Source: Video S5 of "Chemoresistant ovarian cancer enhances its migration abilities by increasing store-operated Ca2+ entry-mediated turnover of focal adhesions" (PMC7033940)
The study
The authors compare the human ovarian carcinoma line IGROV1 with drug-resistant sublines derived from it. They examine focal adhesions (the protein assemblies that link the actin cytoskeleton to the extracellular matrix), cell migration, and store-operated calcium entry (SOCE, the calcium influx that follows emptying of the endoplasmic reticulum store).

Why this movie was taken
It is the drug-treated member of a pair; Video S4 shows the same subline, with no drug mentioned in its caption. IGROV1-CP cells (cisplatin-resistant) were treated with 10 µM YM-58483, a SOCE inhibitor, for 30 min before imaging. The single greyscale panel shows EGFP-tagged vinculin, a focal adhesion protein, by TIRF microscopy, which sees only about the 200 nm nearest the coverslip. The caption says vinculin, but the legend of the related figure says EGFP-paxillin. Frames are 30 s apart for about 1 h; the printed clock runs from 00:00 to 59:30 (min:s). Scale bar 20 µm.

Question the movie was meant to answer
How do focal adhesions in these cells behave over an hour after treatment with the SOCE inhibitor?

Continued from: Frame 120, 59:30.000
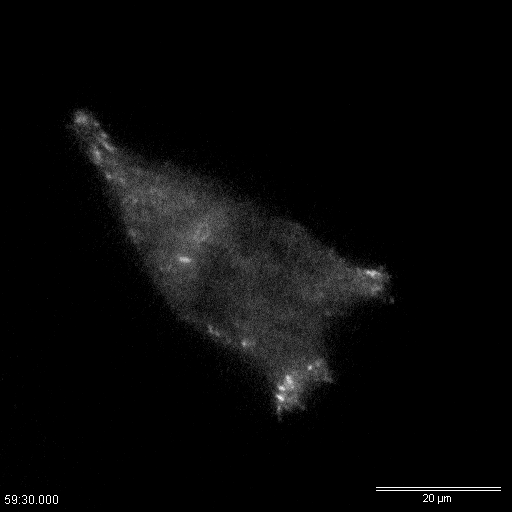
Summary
This IGROV1-CP cell holds the coverslip through integrin adhesions tied to actin. The tagged protein (vinculin, or paxillin per the figure legend) reports where they gain or lose protein. The display scales every frame to its brightest point, which hides the main trend. With that allowed for, corner adhesions strengthen over the first 15–20 minutes: the longer arm's main streaks gain about three-quarters by 16:00, while the flank anchor and inner patches fade. Meanwhile the footprint spreads by over a tenth and reaches the separate patch, probably making it a third corner of this cell. From about 20:00 the corner adhesions lose protein steadily and, from about 41:00, break into shorter pieces or spots; the longer arm's main streaks end near a fifth of their peak. An isolated contact beneath the body keeps nearly all its signal, so bleaching alone cannot explain this. Small marginal contacts come and go. The longer arm's extreme tip ends about 3 µm farther out than it began, in fitful steps, while the body makes no net travel. The drops at 20:00 and 36:30 were display effects.

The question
Partly. After 30 min in YM-58483, this cell keeps adhesion sites in the same regions for the hour, but the protein in its corner adhesions rises and then falls several-fold, and small contacts form and vanish within minutes. Turnover is therefore not abolished. The cell in Video S4, with no drug mentioned, also keeps adhesions at both ends for the hour, so fixed sites are no sign of a drug effect; the IGROV1-CP cell in Video S2 instead changes several peripheral clusters between views 10 minutes apart, so cells vary widely. In breast cancer cells, knockdown of STIM1 or Orai1 enlarges and brightens adhesions (PMC8158756). This cell's early strengthening resembles that, its later loss does not, and neither can be credited to the drug without a pre-drug baseline or calcium readout. Several cells need comparing by adhesion lifetime, assembly and disassembly rates.

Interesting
The isolated contact beneath the body stays almost fixed from 00:00 to 59:30, its signal within about 15%, outlasting many peripheral ones. It could be a mature or fibrillar adhesion. Persistence is clear; identity is a guess. Tensin and α5β1-integrin staining with photobleaching recovery would test it.

Corner adhesions strengthen, then thin and fragment. Falling actomyosin tension could explain the second phase, as could phototoxicity or a slow effect of the drug; bleaching is at most a small part. I am fairly sure of the change, unsure of the cause. Traction-force imaging, phospho-myosin staining, and vehicle-treated and low-light controls would separate these.

The third corner forms a small hooked arc by about 13:30 that closes into a ring by 19:30 and opens by 24:00. It might be a podosome-like assembly, or simply adhesions around raised membrane. Confidence in a podosome is low. Live F-actin and cortactin imaging on fluorescent gelatin would show whether it has an actin core and degrades matrix.

